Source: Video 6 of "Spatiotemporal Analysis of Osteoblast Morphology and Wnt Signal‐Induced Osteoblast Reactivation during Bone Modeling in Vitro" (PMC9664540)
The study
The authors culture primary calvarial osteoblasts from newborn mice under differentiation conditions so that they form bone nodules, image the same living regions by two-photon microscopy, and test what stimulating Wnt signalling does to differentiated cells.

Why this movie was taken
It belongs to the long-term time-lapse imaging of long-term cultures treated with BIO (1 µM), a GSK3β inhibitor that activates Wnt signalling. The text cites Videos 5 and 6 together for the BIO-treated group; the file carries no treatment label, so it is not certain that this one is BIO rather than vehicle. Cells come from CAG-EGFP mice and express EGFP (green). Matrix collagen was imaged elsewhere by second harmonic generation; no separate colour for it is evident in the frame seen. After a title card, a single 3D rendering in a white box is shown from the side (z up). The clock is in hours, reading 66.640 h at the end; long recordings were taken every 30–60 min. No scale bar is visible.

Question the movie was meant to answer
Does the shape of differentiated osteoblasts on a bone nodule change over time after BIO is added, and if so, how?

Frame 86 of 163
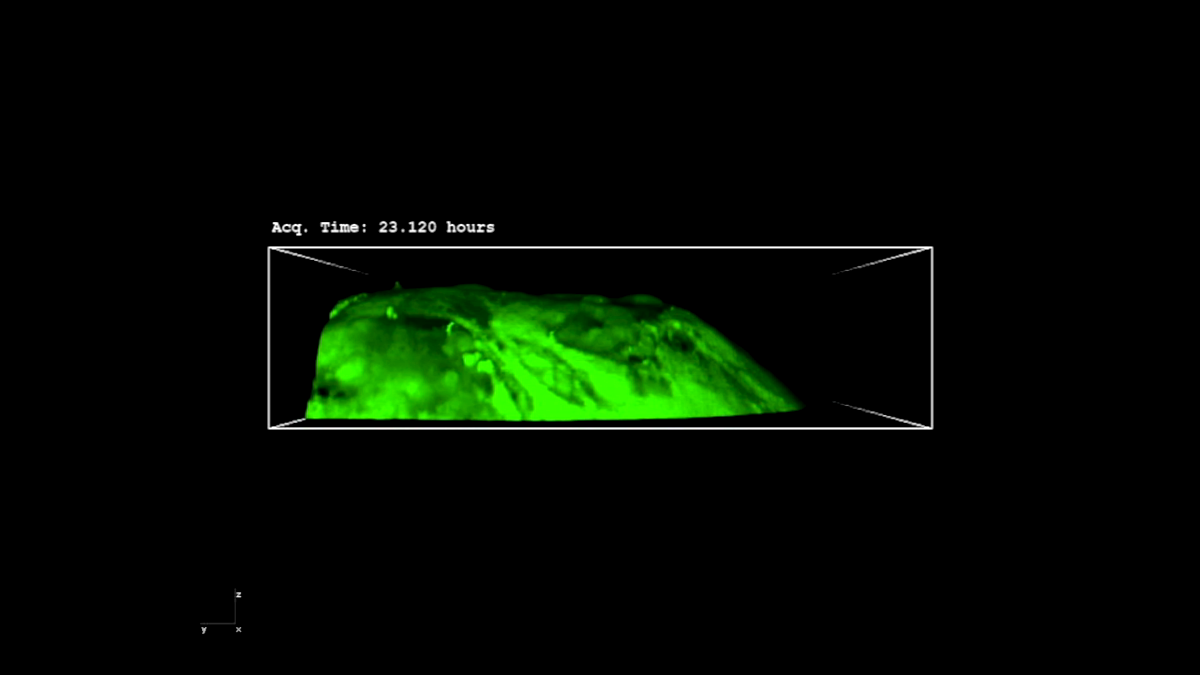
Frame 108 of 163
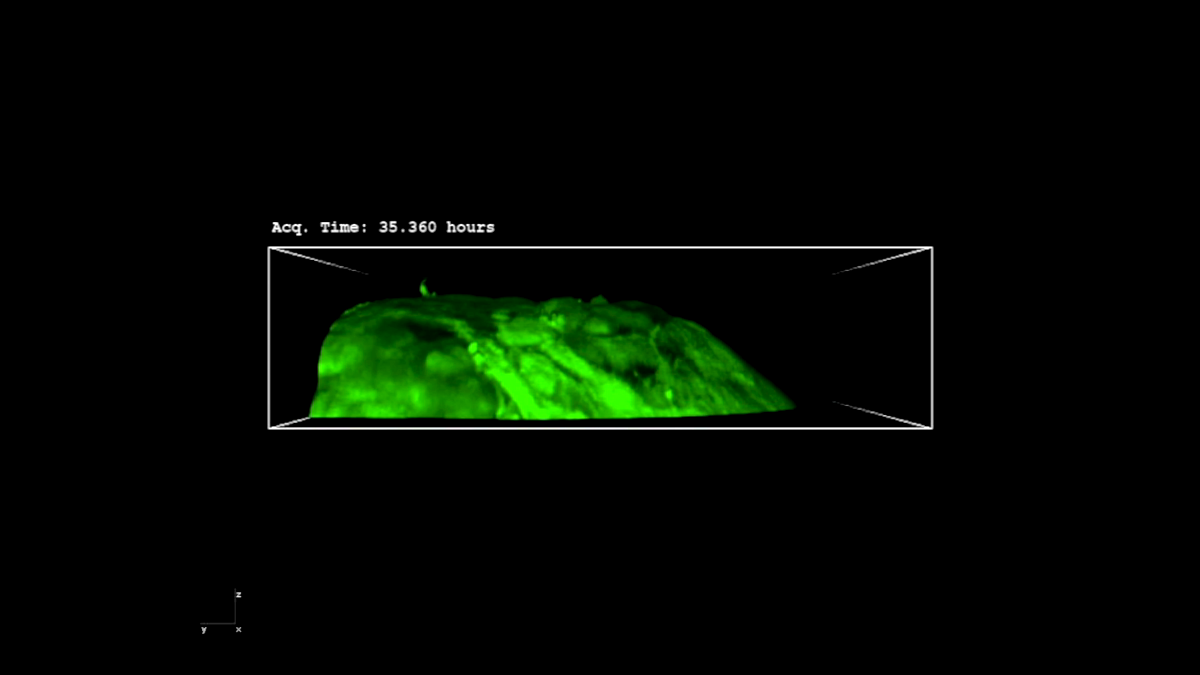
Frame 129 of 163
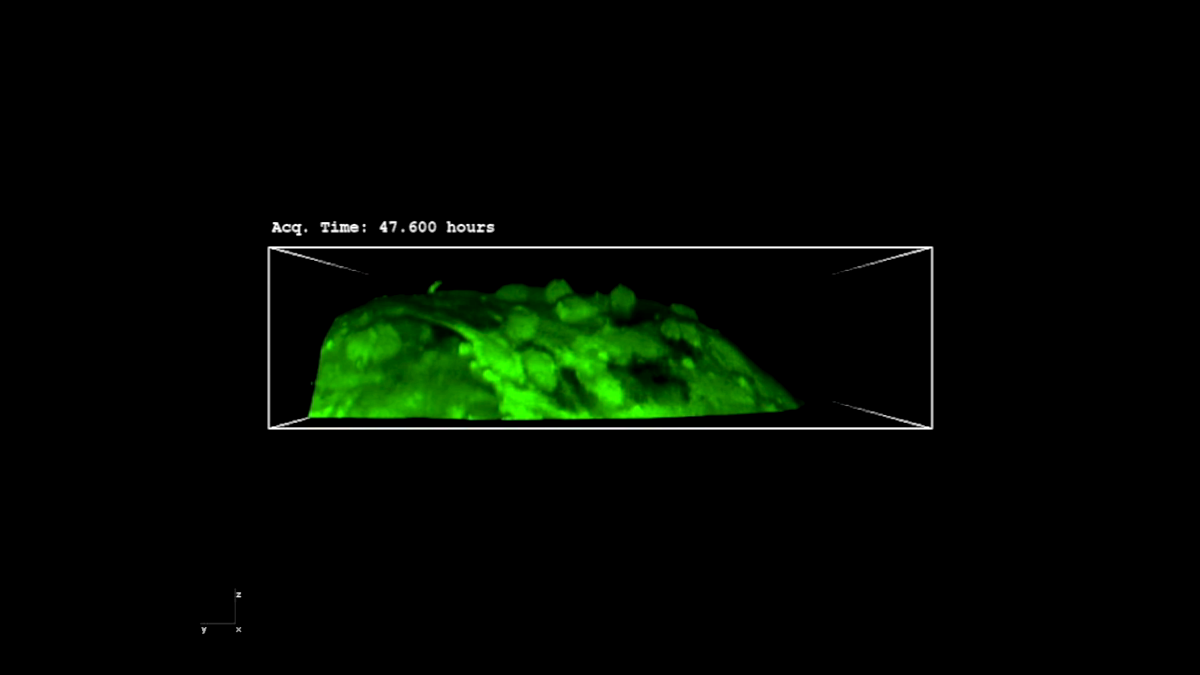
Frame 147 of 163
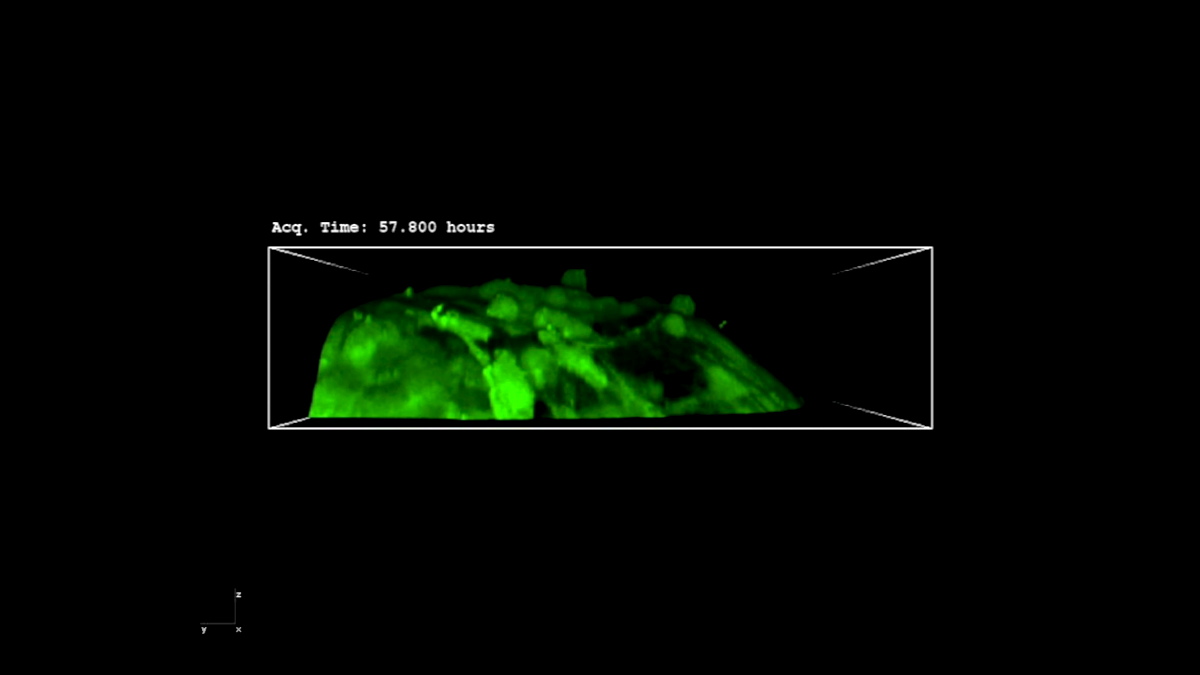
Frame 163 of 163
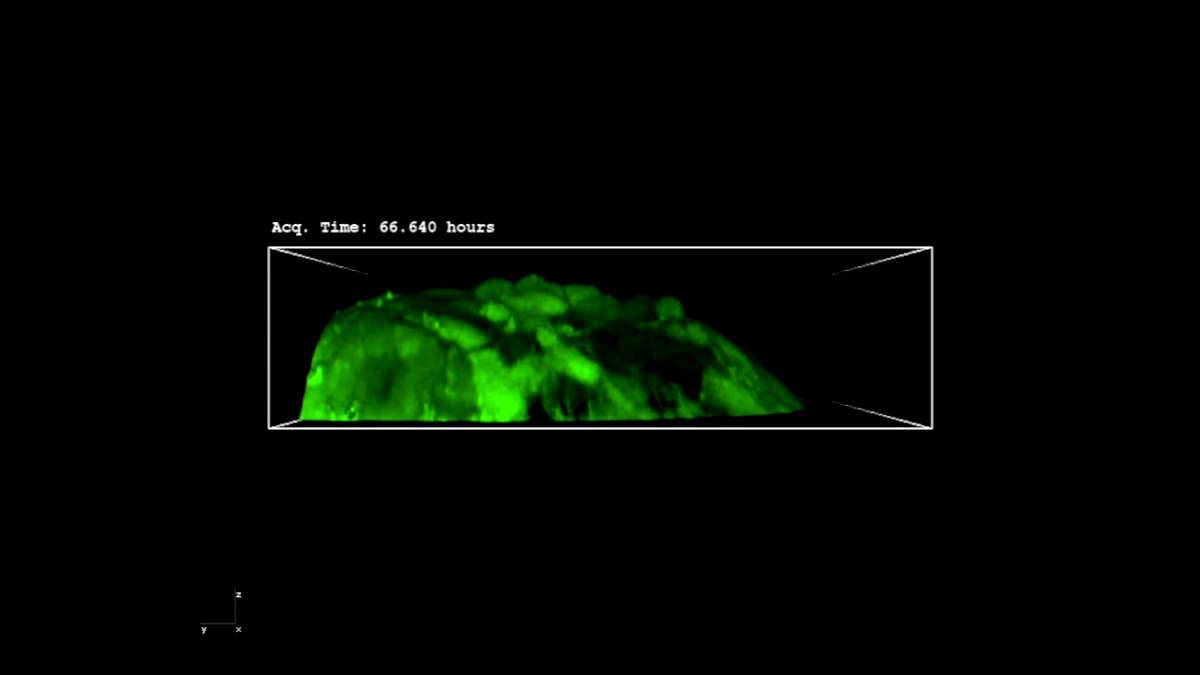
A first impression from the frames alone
A regional, late and lasting change from flat cover to plump cells, ending in a cobblestone-like cluster. Seen: at 37 h the crest carries only low swellings. By about 43 h several domes stand on it, by 47.6 h there are separate round or angular bodies, and by 64-67 h the bodies are broad and abutting. Earlier ovals (6-11 h) subsided, but this state lasts more than 20 h. Established: matrix-producing osteoblasts are typically plumper than bone-lining cells, and β-catenin takes part in both transcription and cadherin junctions. Inference: two steps may be separable, first loss of spreading with separation into balls, then compaction with new cell-cell contact while thickness is kept. The near-simultaneous onset in several neighbours suggests a regional trigger or mechanical coupling. Uncovering of deeper cells, culture ageing and light damage are not excluded, and BIO treatment is unconfirmed.

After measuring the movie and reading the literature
Plump cells appear on nodule after 35 hours
In one bone nodule given a Wnt-activating drug, plump cells came to stand on the previously smooth top from about 35–42 hours onward, an effect the authors already report and show in their Figure 5, although some of these cells seem to have been plump beforehand and may have moved up.

The decisive test cannot be run: there is one side view and no raw stack, so whether any single flat cell became plump is untested. A lasting compaction step was looked for and not found.

What is seen, in one BIO nodule, is a late and lasting change of the crest. Its height above the left shoulder stays level to about 33 h and then rises about 19 pixels by 52 h. Six of sixteen neighbouring outline segments leave baseline at 34-41.5 h; at a stricter threshold five do so at 36-43.5 h, and only four hold at both thresholds in absolute height. Falling brightness would not lift an outline. Roughness rises from 1.7 to 4.8, or 2.3 to 3.9 at the stricter threshold.

Figure 5A labels this nodule BIO and that of Video 5 Control. The one control nodule shows no comparable crest change, but it is not inert: its left flank rises 13-15 pixels with clumped bodies from about 40 h, and its roughness also increases at the stricter threshold. Culture time or light may therefore contribute.

The start was not uniformly flat. Plump ovals lie on the upper slope from about 10 h and clearly by 23-34 h. One oval can be followed by eye from the slope at 33 h into the crest at 38 h, with uncertain identity. A dark opening in the flank grows at about 34-61 h, and in Video 4 a flat sheet spreads and opens over cobblestone cells. Part of the change may thus be arrival or uncovering of cells already plump. Bodies abut at 39-42 h, separate, and abut again after 60 h; the outline flattens near 62 h and recovers. Contact cannot be told from overlap, and cadherin or beta-catenin involvement is untested.

I hold a BIO-linked change as likely (0.8), with true plumping as its main part at 0.55. The paper states the conversion, enlarges this crest, and reports greater sphericity than vehicle in 20 samples from five experiments. Its expression data are mixed: ALP up on Days 3 and 14, Runx2 on Day 14, Bglap and Col1 unchanged. BIO has other kinase targets, so Wnt as cause is inferred. Thickening of flat lining cells under sclerostin antibody is reported in mice.

The finding is in the source paper. What remains is the delay of about a day and a half, the regional onset within about 7 h, and the hint that some cells arrive already plump, all from one nodule. Tracking cells in raw stacks of several BIO and vehicle nodules would decide.

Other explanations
1. Already plump cells migrate upslope or are uncovered by a thinning cover. For: pre-existing ovals, 1 oval seemingly followed upward, growing opening, a flat sheet that spreads and opens over cobblestone cells in Video 4, high motility of cuboidal cells (Fig. 4C). Against: static uncovering alone would not lift the outline by about 20 px; sphericity rises over vehicle in the paper. As main cause 0.35.
2. Light damage, stress or ageing. For: late onset, interior brightness 203 to 88, gaps; the control also changes after about 40 h on its left flank, and its roughness at threshold 50 rises 1.4 to 2.3, p = 1e-4. Against: no comparable control crest change despite slightly denser sampling; vehicle comparison in Fig. 5D-F. Exposure and brightness were not matched. 0.1.
3. Rendering, drift or tilt. For: early saturation, moving shoulder, dependence of some bins on reference. Against: dimming would not lift an outline; 4 bins survive in absolute height at both thresholds. 0.03.
4. Regional trigger or mechanical coupling. For: 4-6 neighbouring bins within about 7 h. Against: a drug in the medium plus local cover failure gives the same; nothing tests coupling. 0.1.
5. Beta-catenin/cadherin re-compaction as a second step: no marker, and the outline shows only a transient dip. 0.05.

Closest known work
Nearest: PMC9664540 (opened), the source itself: same nodule, same conclusion; what is left is the hour-scale timing and the signs of emergence. PMC13046724 (passages opened): sclerostin antibody makes flat labelled lining cells thicker in mice; the passages report in vivo end points; it cites Kim 2012 and 2017 for lining-cell conversion. PMC8678613 (passages opened): plump and flat labelled cells in sections, same conversion statement. PMC5413385 and PMC3529414 (Kim papers): tried, not in the open collection, known only through these citations. PMC13025603 (passages opened): 3 and 30 µM BIO lowers ALP activity in human mesenchymal cells, and BIO has JAK and other targets, so Wnt specificity is not given; no live shape imaging in the passages read.

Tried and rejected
Two thresholds, and relative versus absolute height: the crest rise survives, but one or two of the six bins do not. Same bin test on the control with no reference, left or right shoulder: left-flank bins rise in absolute height and against the right shoulder; crest bins 210-310 rise at most 5.6 px in absolute height, bin 335 up to 9.7 px. Roughness contrast is weaker at threshold 50 (BIO 2.3 to 3.9; control 1.4 to 2.3). Lasting compaction: rejected on the outline. My earlier count of five bins within about 4 h is replaced by 4-6 bins within about 7 h. The first brightness scan cut off the nodule base and is used only for repeated frames. Control times are approximated as evenly spaced distinct frames.

